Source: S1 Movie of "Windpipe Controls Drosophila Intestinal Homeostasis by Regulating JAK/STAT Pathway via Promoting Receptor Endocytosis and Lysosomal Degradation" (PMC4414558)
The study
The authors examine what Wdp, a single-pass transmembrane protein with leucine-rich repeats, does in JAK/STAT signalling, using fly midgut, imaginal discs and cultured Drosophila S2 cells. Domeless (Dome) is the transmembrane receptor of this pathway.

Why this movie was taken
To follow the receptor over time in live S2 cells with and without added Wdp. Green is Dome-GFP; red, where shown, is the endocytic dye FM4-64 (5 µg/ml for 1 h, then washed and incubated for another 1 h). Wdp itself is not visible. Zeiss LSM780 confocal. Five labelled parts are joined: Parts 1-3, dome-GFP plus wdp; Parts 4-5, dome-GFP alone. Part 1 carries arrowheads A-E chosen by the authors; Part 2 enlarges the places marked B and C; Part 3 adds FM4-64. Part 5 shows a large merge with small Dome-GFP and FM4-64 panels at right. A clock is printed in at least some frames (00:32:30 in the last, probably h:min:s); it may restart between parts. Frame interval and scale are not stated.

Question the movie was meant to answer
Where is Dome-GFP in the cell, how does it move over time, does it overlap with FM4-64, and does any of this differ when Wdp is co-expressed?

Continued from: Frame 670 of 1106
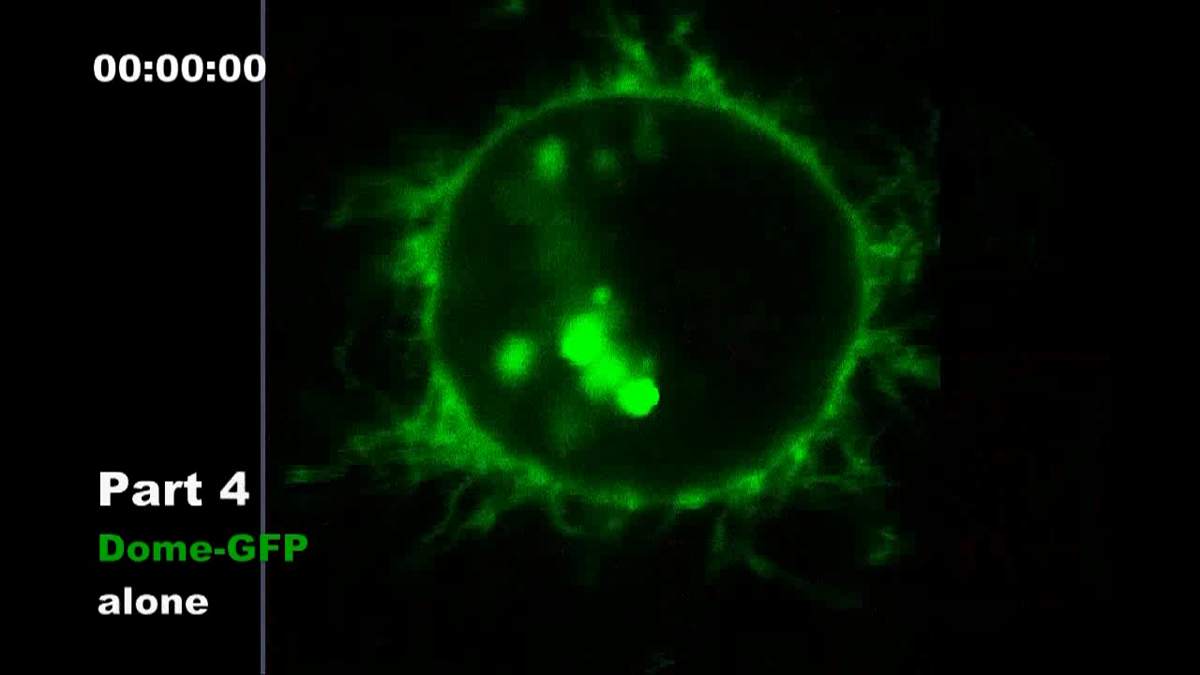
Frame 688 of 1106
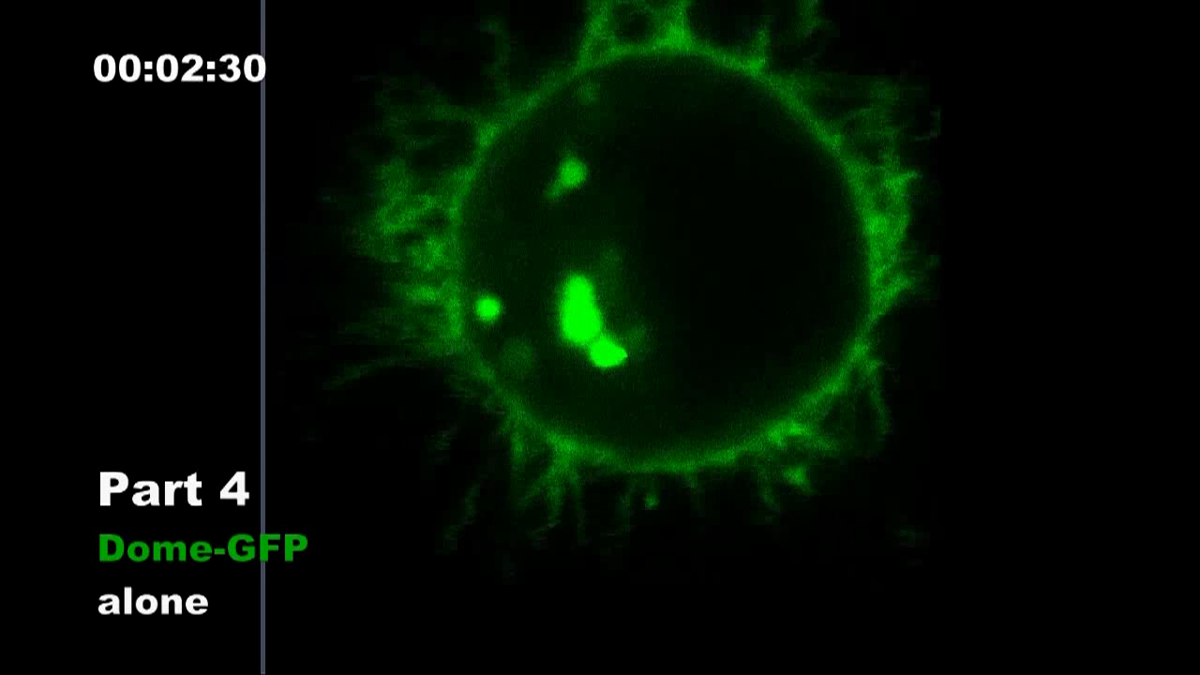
Without added Wdp, Dome keeps lining the plasma membrane continuously to 2:30 and does not gather into lasting cortical spots like B or C. In the Wdp-expressing cell those took about 10 min to emerge, so this interval is too short to settle the contrast. The receptor-bearing projections are rapidly remodelled: a long loop extends from the edge and is soon gone, as expected of actin-driven filopodia or ruffles, though thin processes can also leave the section.

Internal Dome compartments are mobile. The round body between the cluster and the nearest edge moves from about 0.7 to 0.9 of the way from the cell centre to the membrane, away from the cluster, and becomes smaller. It could be an endosome or secretory carrier moving outward along microtubules, but no fusion with the membrane is visible. A second body appears abruptly between the cluster and another edge and grows a short tail, which persists. The tail could be a recycling tubule or a touching vesicle. The whole cell shifts too, so focus changes probably explain part of these appearances.

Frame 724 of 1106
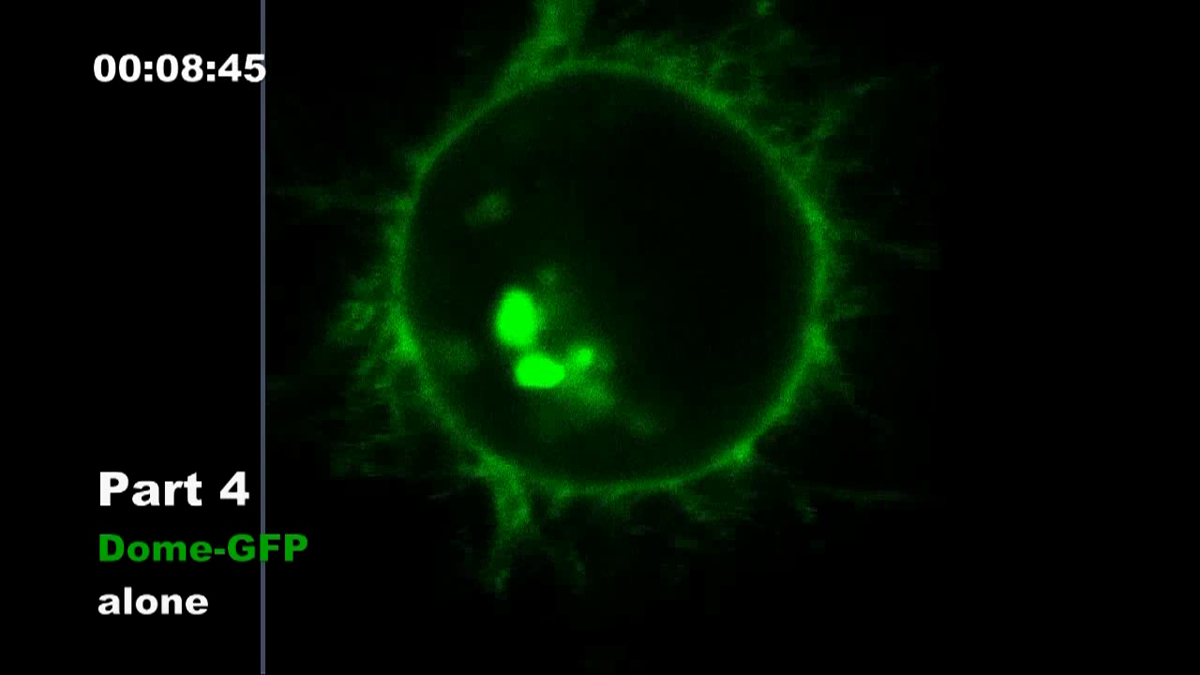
Without added Wdp, Dome remains a continuous layer along the plasma membrane to 8:45, about a fifth dimmer than at the start but with no lasting cortical spots like B or C. The projections keep changing, including a thicker receptor-bearing process on the edge nearest the cluster. This is nearly the time the Wdp-expressing cell's spots took to emerge, so the contrast is growing but not yet decisive.

The tailed body dims at 5:00, recovers by 7:30 and dims again at 8:45, while a small body beside the cluster brightens at both low points. Opposite changes like these indicate focus shifts. The tail also outlasts them, so two adjoining compartments look likelier than a transient tubule.

The round body near the edge behaves differently. It dims from 3:45, flares up again just before 6:15, then loses most of its signal over the next few images, leaving a faint, broader patch in the same area that does not recover with the tailed body. Sudden loss in place therefore also occurs without added Wdp. It may have ruptured, been quenched by acid, or moved largely out of plane; no fusion with the membrane is visible.

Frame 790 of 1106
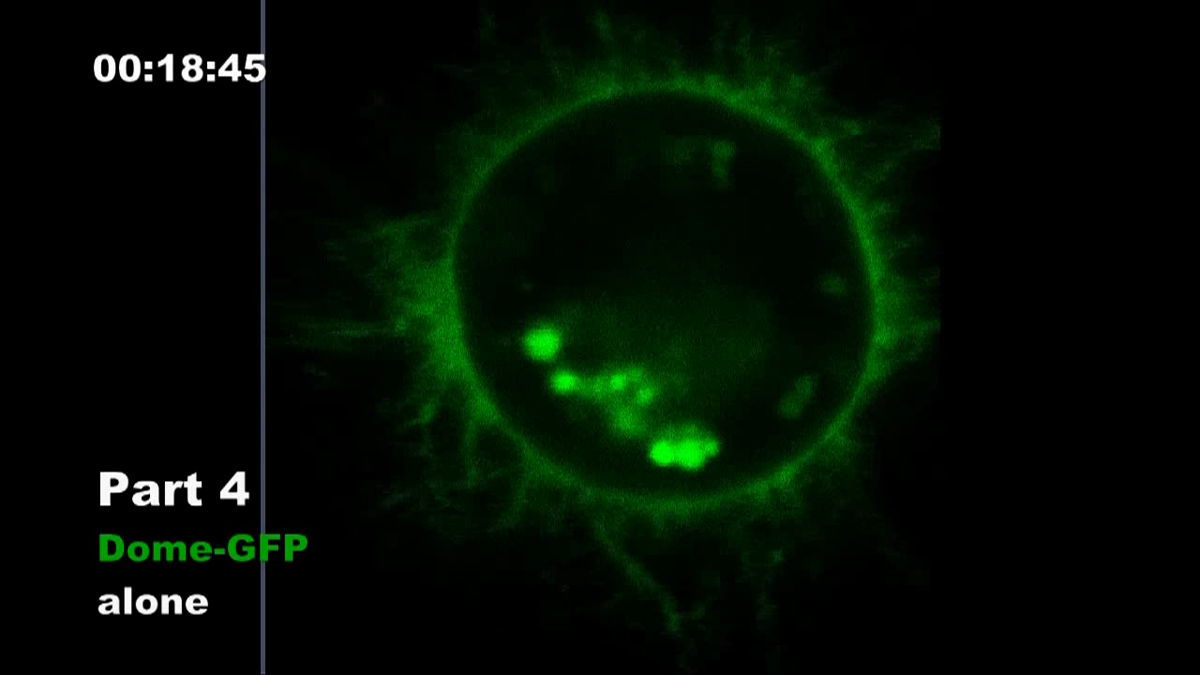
Without added Wdp, Dome stays as a continuous layer along the plasma membrane and in its projections to 18:45, at about three quarters of its starting brightness. That is well past the roughly 10 min in which B and C emerged, and no compact spot condenses from the layer. This strengthens the contrast with Wdp, though it compares single cells. Small, faint Dome bodies do appear near the edge opposite the cluster from about 12:30, but they lie slightly deeper than the membrane and were not seen to bud from it.

Internally, the two brightest bodies shrink and dim to about 17:30 and partly recover by 18:45, while receptor-bearing material beside them resolves into a beaded chain. Nearer the membrane, a faint body brightens from 11:15 and becomes a bright lobed group in one step at about 17:30. Vesicle clustering or receptor transfer could contribute, but none is visible, and such widespread gains and losses point mainly to a changing focal plane.

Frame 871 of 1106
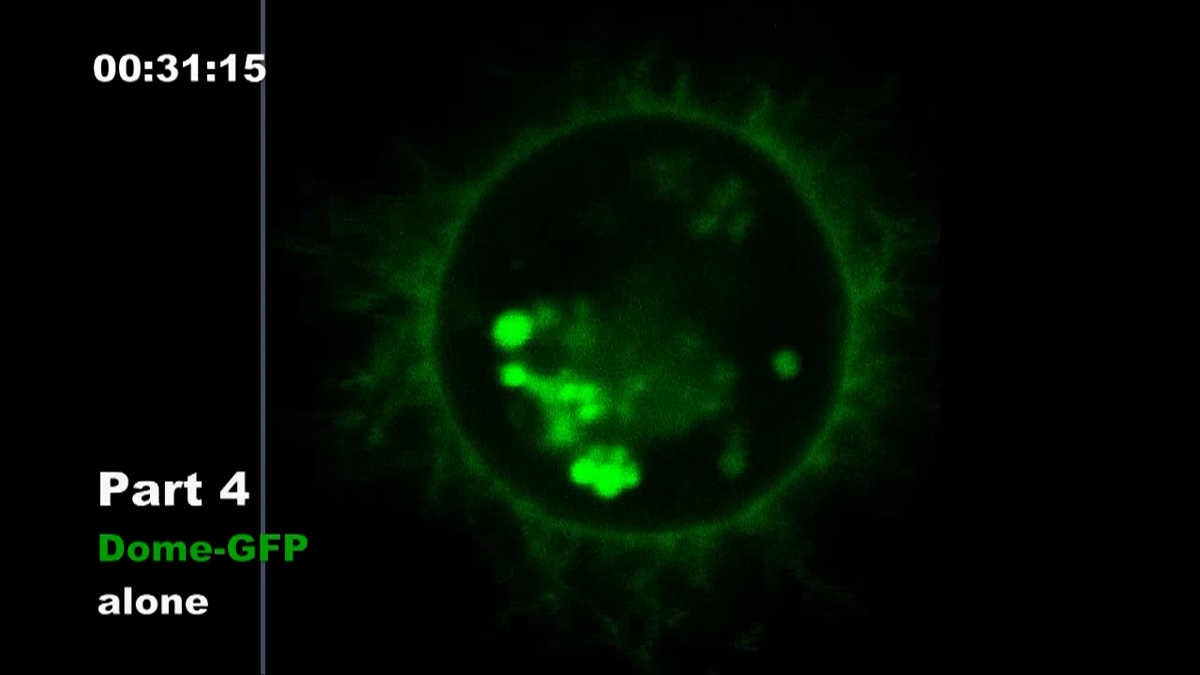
Without added Wdp, Dome still lines the plasma membrane as a continuous layer at 31:15, almost the full length of Part 1, and no spot condenses from it as B and C did. The long projection below the cluster disappears by 20:00, yet the layer persists. The layer has nevertheless dimmed to about half its starting brightness, while more Dome appears inside from 25:00. This could include internalisation, but bleaching at the surface and a focus change inside are at least as likely.

Most internal bodies dim to 22:30-27:30 and then recover, the lobed group first and the isolated round body last. Bodies at different depths crossing the section would explain this order better than receptor loss and resupply. Small bodies around a hazy central region likewise appear by 25:00 and mostly fade by 31:15; the haze could be ER receptor or out-of-focus signal.

At about 25:00, a body just inside the membrane opposite the cluster is replaced, in one step of about 20 s, by a similarly bright one deeper in, which stays there. The two lie at about 0.83 and 0.7 of the cell radius. It may be one endosome carrying Dome inward, but the lobed group and haze bodies brighten in the same moments, so a focus change could have revealed a different body.

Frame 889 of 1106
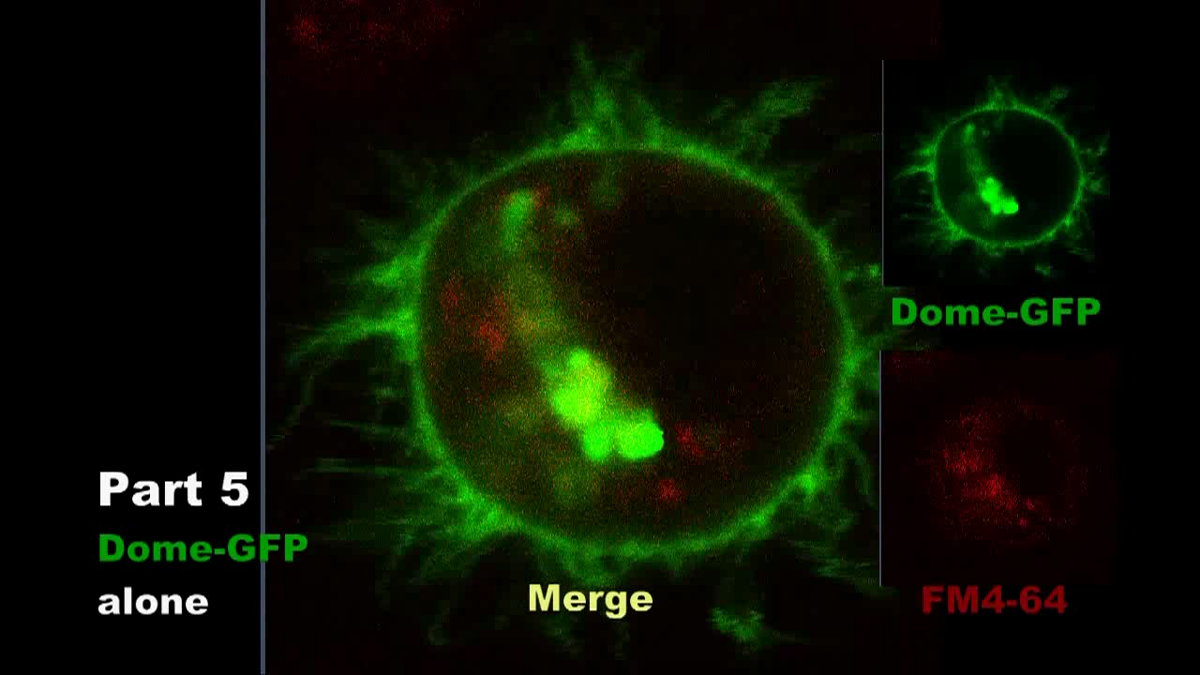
Without added Wdp, Dome is still a continuous surface layer when Part 4 ends at 32:30, and no B- or C-like spot has condensed from it. The contrast with Wdp thus held for the whole recording, though only between single cells.

Part 5 then asks which of this cell's receptor lies on the endocytic route; its stronger surface signal comes with the cut and is not a response. The bright cluster beside the clear region suggests the Part 4 cell replayed from its start. FM4-64 is largely absent from the Dome-rich membrane and projections, as expected after the chase, so this layer is probably true surface receptor.

Internally the overlap is partial. The part of the cluster farther from its tip carries the most dye, so some Dome probably reaches late endosomes or lysosomes without added Wdp, although GFP bleed-through could contribute. Other dye patches, near the cell edge and beyond the cluster's tip, hold little Dome, so not all endocytic compartments are receptor-rich.

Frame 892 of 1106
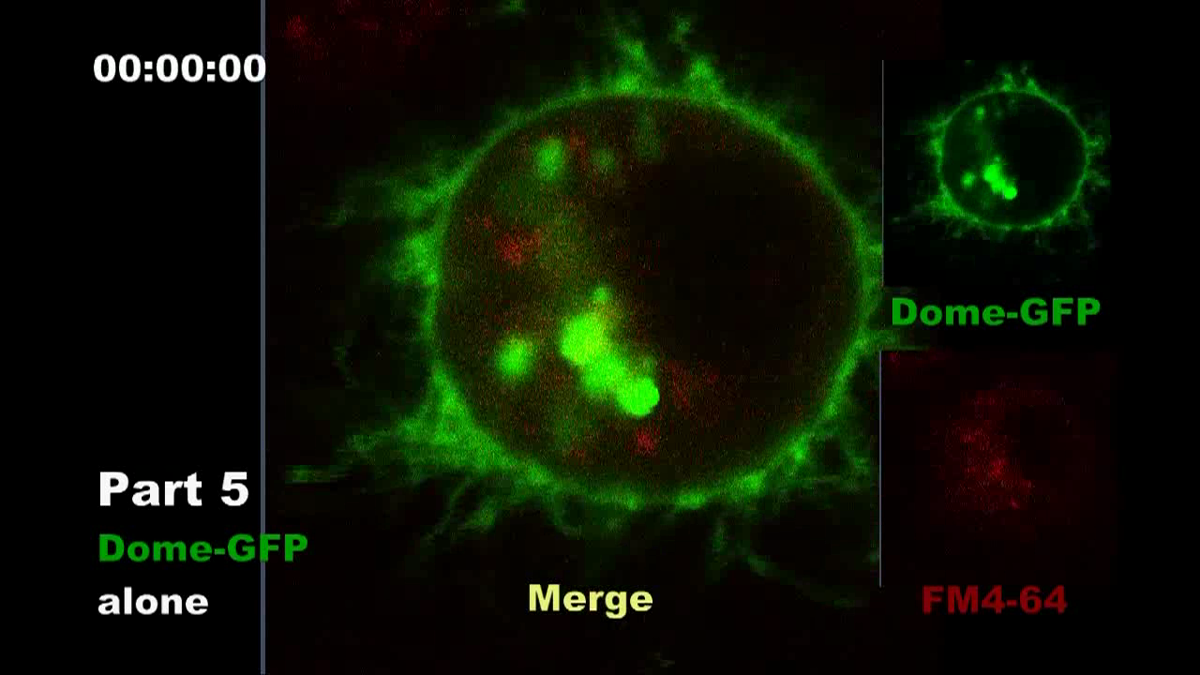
Without added Wdp, Dome still lines the plasma membrane continuously and forms no lasting cortical spots, while the receptor-bearing projections reorganise within seconds. The layer carries almost no FM4-64, so receptor there still appears separate from the dye-labelled endocytic pool. The clock advances only every 1:15, with several images between steps, so this interval probably covers about half a minute.

Inside, a faint Dome patch between the cluster and the nearest edge becomes a bright, round body in the last step, with little dye. It is probably the mobile body seen early in Part 4, supporting a replay of that cell. It could be an early endosome filled after the wash or a secretory carrier. However, it barely moves relative to the cluster as it brightens, the hazy receptor band beyond the cluster fades, and the cluster narrows into a chain. A focus shift therefore explains this better than receptor delivery.

Dye patches near the edge and below the cluster's tip persist with little Dome, so the partial overlap holds.

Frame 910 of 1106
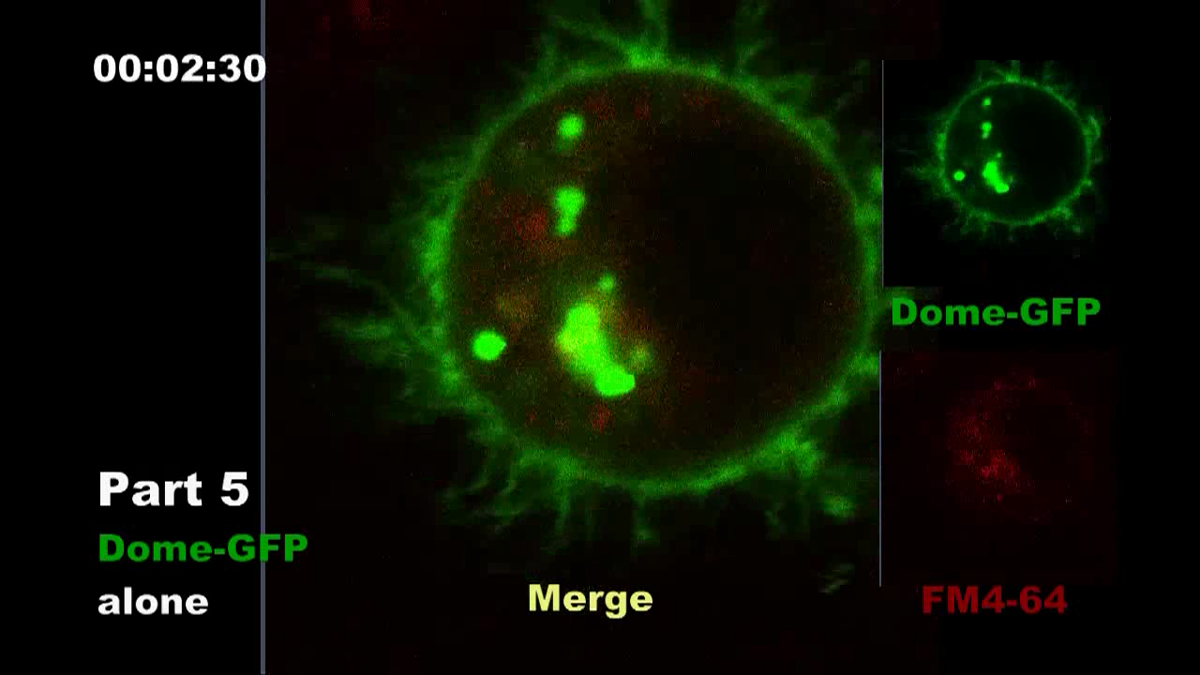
Without added Wdp, the Dome-rich bodies nearest the cell edge still carry little FM4-64, while the surface layer stays continuous and its projections keep reorganising. The round body shifts away from the cluster, from about 0.7 to 0.9 of the way to the plasma membrane by 2:30. A second body appears abruptly in the formerly hazy region by 1:15 and gains a tail, also nearly dye-free, although dye lies close by. Both repeat the start of Part 4 exactly, so this is the same recording and not independent evidence. They could be secretory carriers or early endosomes filled after the wash; the second body's sudden arrival favours entry into focus.

The overlap is clearest along the side of the cluster facing the nearest edge and in a faint body between it and the round one. Dye signal at that end of the cluster is more than twice that in the equally bright round body, so bleed-through of GFP cannot explain it and some Dome probably does reach older endocytic compartments.

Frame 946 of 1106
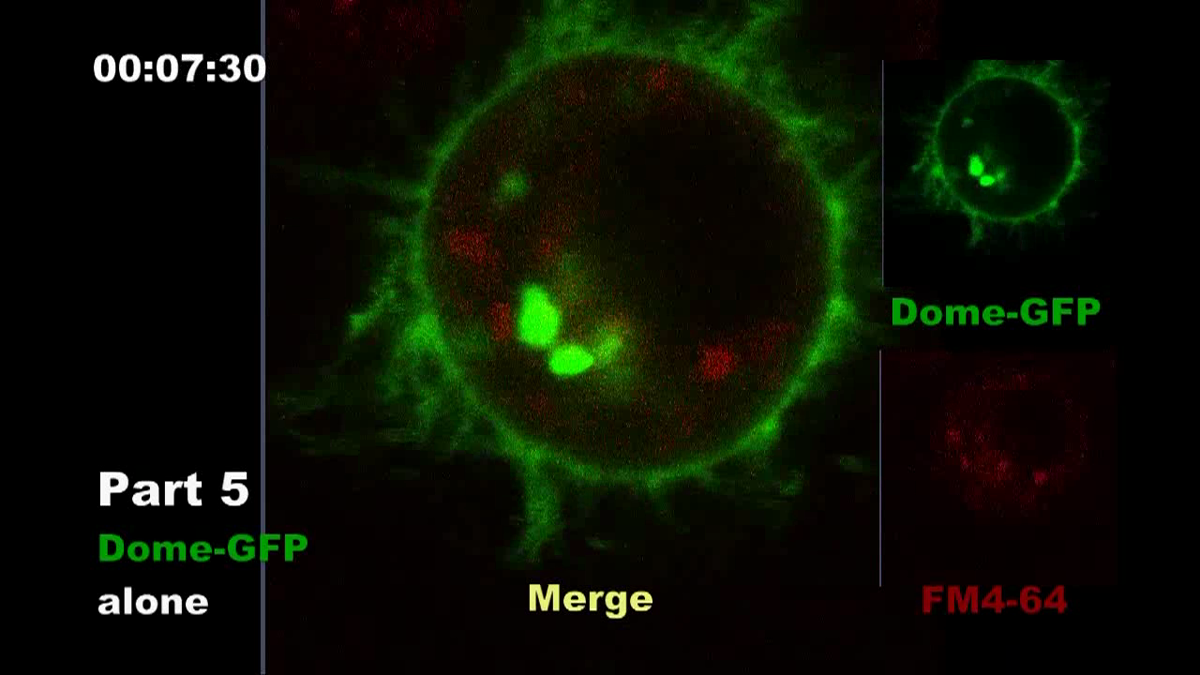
Without added Wdp, the dye overlapping the Dome cluster weakens, so less receptor may be in older endocytic compartments than the earlier overlap suggested. As the cluster resolves into touching, rounded Dome bodies, its FM4-64 signal falls by about a third at 3:45 and more by 7:30, though it stays above that in the round body. Much of the dye now flanks the cluster, ending as a separate patch on the side facing the nearest edge. These could be docked compartments or neighbouring domains, or a different depth of the same compartments. A small side body carries both signals clearly, so partial overlap remains.

Across the cell, a dye-rich body holding almost no Dome appears faintly, weakens and returns brighter as the tailed body dims again. Such opposite changes favour a focus shift over dye delivery. The round body near the edge also disappears, as it did in Part 4, with no visible fusion.

The surface layer stays continuous, nearly dye-free and without cortical spots.

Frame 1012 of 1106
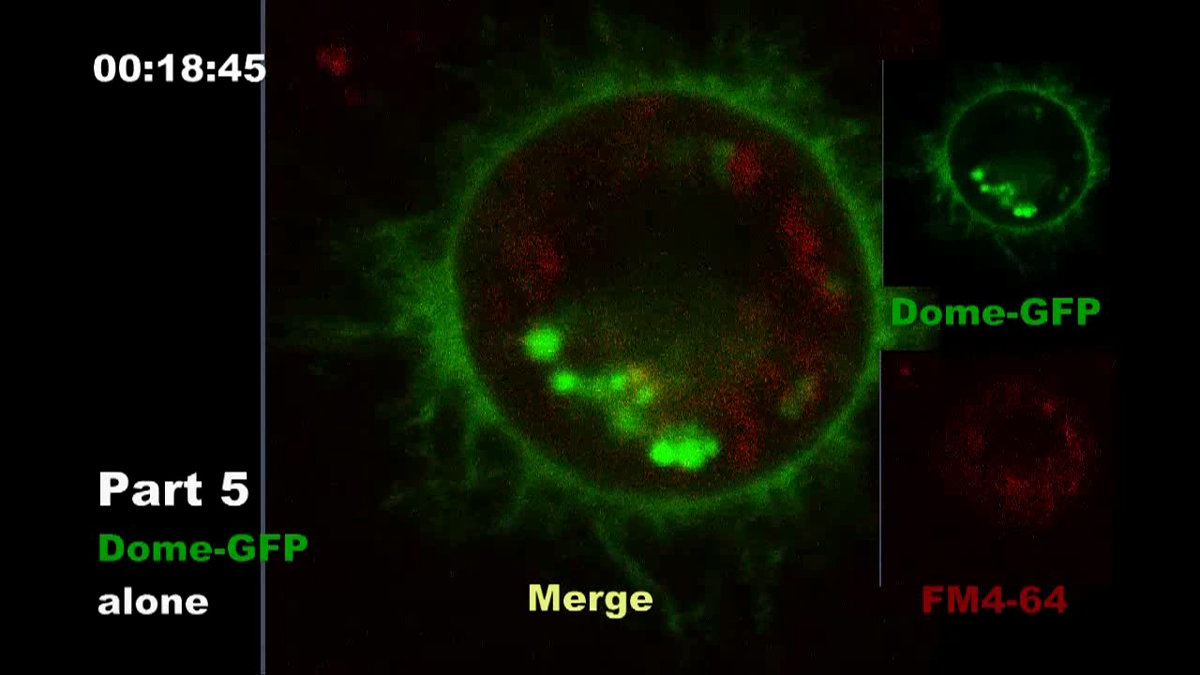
Without added Wdp, the Dome bodies just inside the edge opposite the cluster mostly sit beside endocytic compartments rather than within them. From 13:45 FM4-64 bodies appear along that side, one of them with a small Dome body touching it but separate. No dye remains outside to take up, so older compartments probably entered the section or moved there. Dome bodies appearing at the same time supports the focus shift inferred in Part 4. One body near that edge does seem to carry both signals by 18:45.

As the two brightest bodies shrink, the inner end of the beaded chain keeps weak dye overlapping or edging its Dome, so a little receptor probably lies in endocytic compartments. The lobed group, faint at 12:30, brightens abruptly between 17:30 and 18:45 along with the chain, favouring focus over receptor transfer. It holds almost no dye, although dye lies next to it.

The surface layer stays continuous, with no B- or C-like spot.

